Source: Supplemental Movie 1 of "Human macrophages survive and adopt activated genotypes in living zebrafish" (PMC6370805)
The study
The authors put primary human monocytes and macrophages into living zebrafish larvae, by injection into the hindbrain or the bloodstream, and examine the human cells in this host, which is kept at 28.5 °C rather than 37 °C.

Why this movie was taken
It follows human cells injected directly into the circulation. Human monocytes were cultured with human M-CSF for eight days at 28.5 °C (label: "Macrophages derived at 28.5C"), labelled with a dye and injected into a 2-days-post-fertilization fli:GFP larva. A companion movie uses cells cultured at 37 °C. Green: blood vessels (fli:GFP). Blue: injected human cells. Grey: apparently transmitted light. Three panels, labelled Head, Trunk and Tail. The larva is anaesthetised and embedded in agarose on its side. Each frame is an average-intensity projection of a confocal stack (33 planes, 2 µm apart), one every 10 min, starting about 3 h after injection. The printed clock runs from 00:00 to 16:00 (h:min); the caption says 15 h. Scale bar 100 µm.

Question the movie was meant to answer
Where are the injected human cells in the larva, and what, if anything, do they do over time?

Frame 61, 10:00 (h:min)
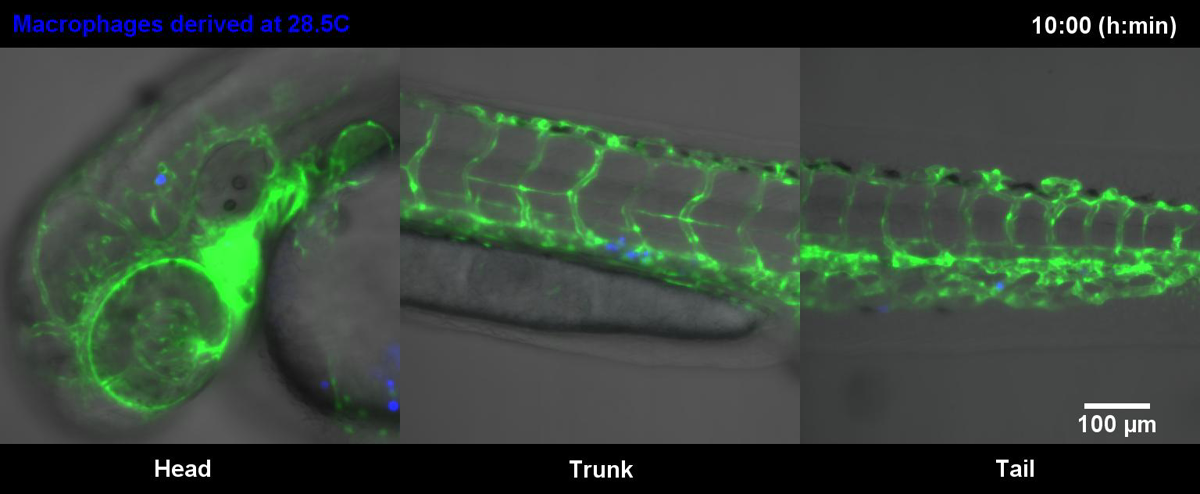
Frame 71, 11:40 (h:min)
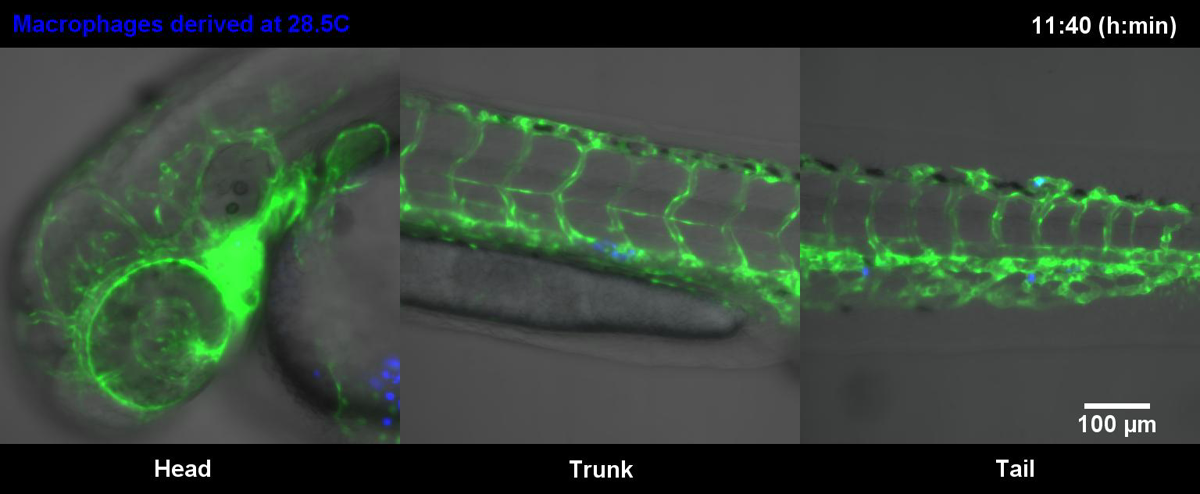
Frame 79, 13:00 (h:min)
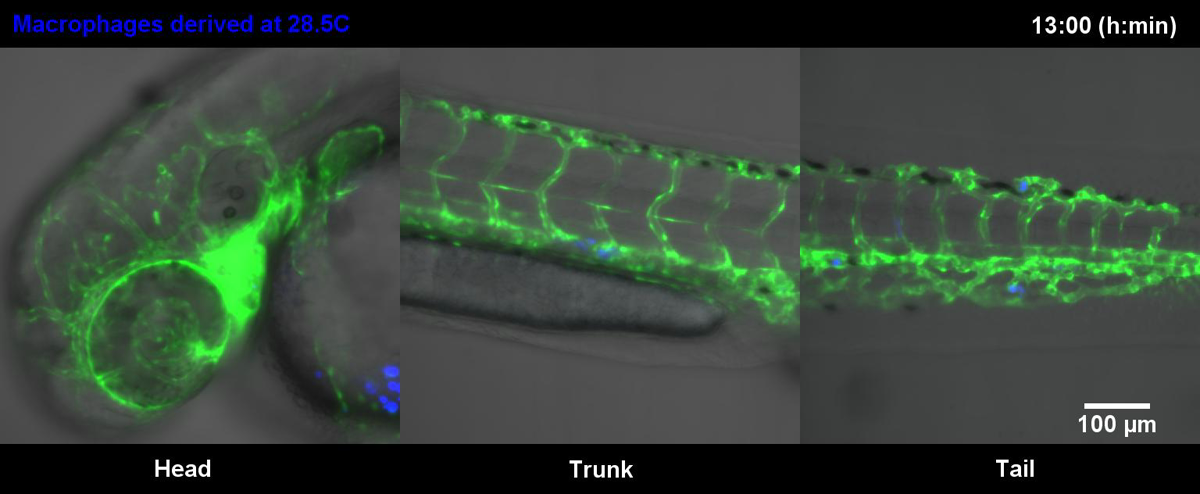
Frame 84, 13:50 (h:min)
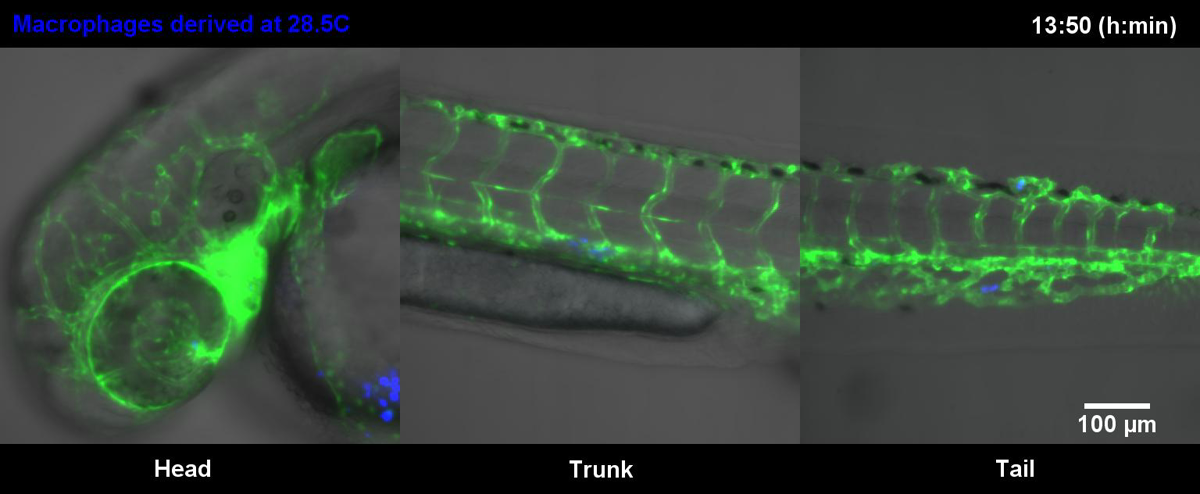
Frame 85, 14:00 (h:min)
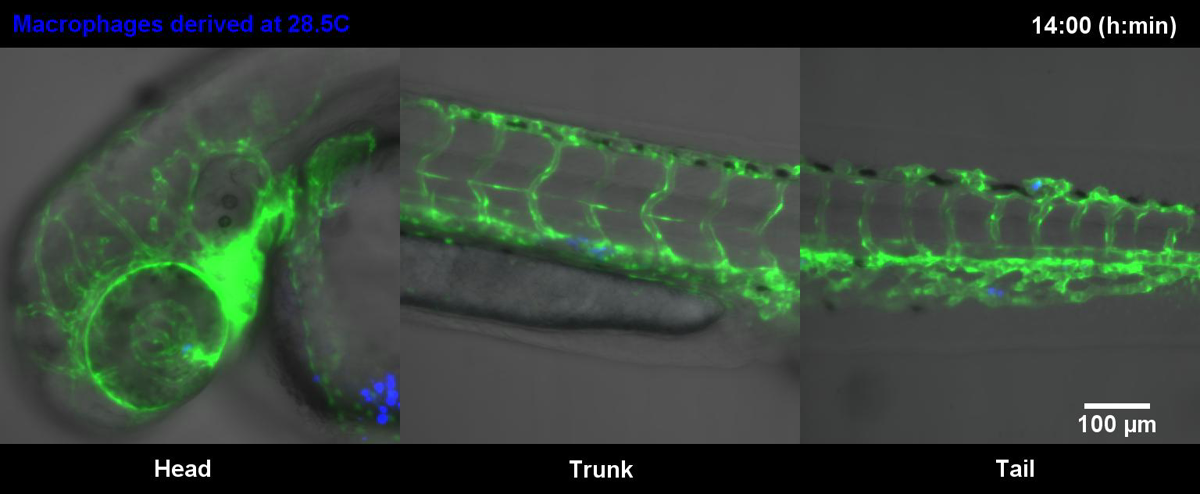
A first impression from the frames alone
A small labelled body settles on the outer side of a forming vessel wall and stays about six hours: a possible extravascular human cell. Seen: around 09:00 a faint signal seems to lie just tailward of the fli:GFP strand. At 09:30 it overlaps the strand, and at 10:00 it is a compact body just headward of it. It then keeps almost the same place beside the strand to 16:00, while the ventral yolk cells gather and rearrange and the strand becomes the headward wall of a narrow channel. It looks smaller than those cells. Inference: if the lumen lies between the two channel walls, this body is outside it, having crossed the wall or been left behind as the vein narrowed. It could instead be a fragment, a cell held by a host phagocyte, or a cell at another depth. The earliest positions are faint, and the apparent crossing may join different objects. The notes mention a nearly fixed yolk cell but not which side of the wall it is on.

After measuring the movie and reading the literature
Small dyed speck lingers beside a vein wall
In one fish, a single dye-labelled speck smaller than the injected human cells stays on the outer side, as seen in a flattened view, of a vein wall forming on the yolk for over six hours; the movie cannot show its depth, whether it is a cell or debris, or whether it ever crossed the wall.

What cannot be tested comes first: the movie is an average projection, so the depth of this object, whether it is a human cell, and whether it lies outside the lumen are all unreadable. This is one body in one of two larvae.

At two days a zebrafish larva returns blood over the yolk through the common cardinal vein, a broad sheet of flow that narrows into a walled channel. The movie catches this. Labelled human cells first pass along the front margin of the sheet. A fli:GFP strand strengthens there later, and by the end two walls bound a narrow channel.

The blue body on the headward side of the strand is real: present in 39 of 39 frames from 09:40 to 16:00. It measures 8-10 um, with about one-fifth the dye signal of full-sized cells on the same yolk.

Two parts of the description need correction. First, it is not fixed. It moves about 20 um along the wall near 11:30 while the yolk rim and a green node stay still. It remains within roughly 11-18 um of the wall. After 14:00 body and wall both go headward with correlated steps, but the body moves 10 px and the wall 2-5 px, so attachment to the wall is not shown. Second, the crossing is not established. The faint signal tailward of the strand is static from 08:50 to 09:20, overlaps the strand at 09:30, and a body appears headward at 09:40 with about 2.5 times the light. No blob is left behind, so one object is plausible; a depth change or a second object fits as well.

In Movie 2, where the vein already has walls, 0 of 168 detections lie headward of the front wall, though a pasted copy of the body was detected in 97 of 97 frames. That is one larva against one, with differently cultured cells and another vein stage, so it does not identify a cause.

The most economical reading is a fragment or shrunken cell, perhaps in a host phagocyte, near the outer face of an assembling wall. Similar compact specks were seen six times earlier. A different depth is a serious rival. A whole human cell left outside, or one that migrated through, is less supported.

The paper's passages and figures that I checked do not show it. Human monocytes outside zebrafish vessels have been shown in 3D, and endothelium extending over tumour cells is known. Only the site is new. Orthogonal views of the original stack would settle depth.

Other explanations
1. Another depth: skin, pericardial edge, yolk surface, or a lumen extending past the visible strand. About 30%. For: average projection of 33 planes, 10x 0.3 NA objective; abrupt brightening at frame 59; steeply curved yolk; body and wall move by different amounts in 85-97. Against: it stays within about 11-18 um of the wall for six hours; correlated small movements in 85-97.

2. Intact small human monocyte left outside by the assembling or narrowing vein. About 11%. For: timing; earlier cells on the same line. Against: about one-fifth the signal of neighbours; if the track is joined, it was first seen tailward of the strand.

3. Intact human monocyte that actively crossed at 09:10-09:40. About 10%. For: positions 343, 336, 324 across a strand at 333 with no leftover blob; human monocytes do leave zebrafish vessels (PMC6764950). Against: 2.5-fold light change, 10-min sampling, incomplete wall that could be passed over, under or around; 1 event only.

4. Dye transferred to a host cell. About 8%. For: documented for DiI. Against: this study used CellTracker; one compact steady signal.

5. Noise, compression, drift or hot pixel. Under 1%: 39 of 39 frames with its own motion.

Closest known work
Nearest: PMC6764950 (opened). Human primary monocytes injected into zebrafish embryos; intravascular, transmigrating and extravascular cells separated in 3D in the caudal plexus about 6 h later. Same: human monocytes outside zebrafish vessels. Differs: 3D evidence, caudal plexus, Zika context. Left as new here: only the site (yolk vein during wall assembly), without proof of identity or depth.

PMC4277486 (opened): tumour cells injected via the zebrafish common cardinal vein leave when endothelium extends over them (9 of 17 events without invasion). Same: wall relocates around a passive cell. Differs: HeLa emboli, existing vessel.

PMC5818000 (opened): red cells outside remodelling mouse mesenteric veins. Same: cells outside a developing vein. Differs: mouse, loss of venous integrity.

PMC10353338 (opened): DiI passes to host tissue and stays in dead cells in zebrafish xenografts. Same: label is not proof of a live human cell. Differs: dye and cells.

PMC10349984 (opened): no match for the searched vein terms.

Helker 2013: recalled only, not returned by the searches.

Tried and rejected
Drift as the cause of the position: yolk-rim patch moves under 1 px to frame 82; eye and otic patches disagreed, so local registration was used. A stable position: rejected (30 um net). Continuous crossing by one object: not established. Body carried by the wall: an earlier draft claimed this; the control withdrew it (body 10 px, wall 2-5 px, frames 85-97). Registration methods disagreed for some patches in 85-97 (rear wall, heap, grey), so exact wall displacement is uncertain. Repeat in Movie 2: none (detection control 97 of 97). The wall test cannot separate body and strand in frames 82-97; nearest-ridge distance was used instead. The grey temporal-difference map could not outline the lumen.

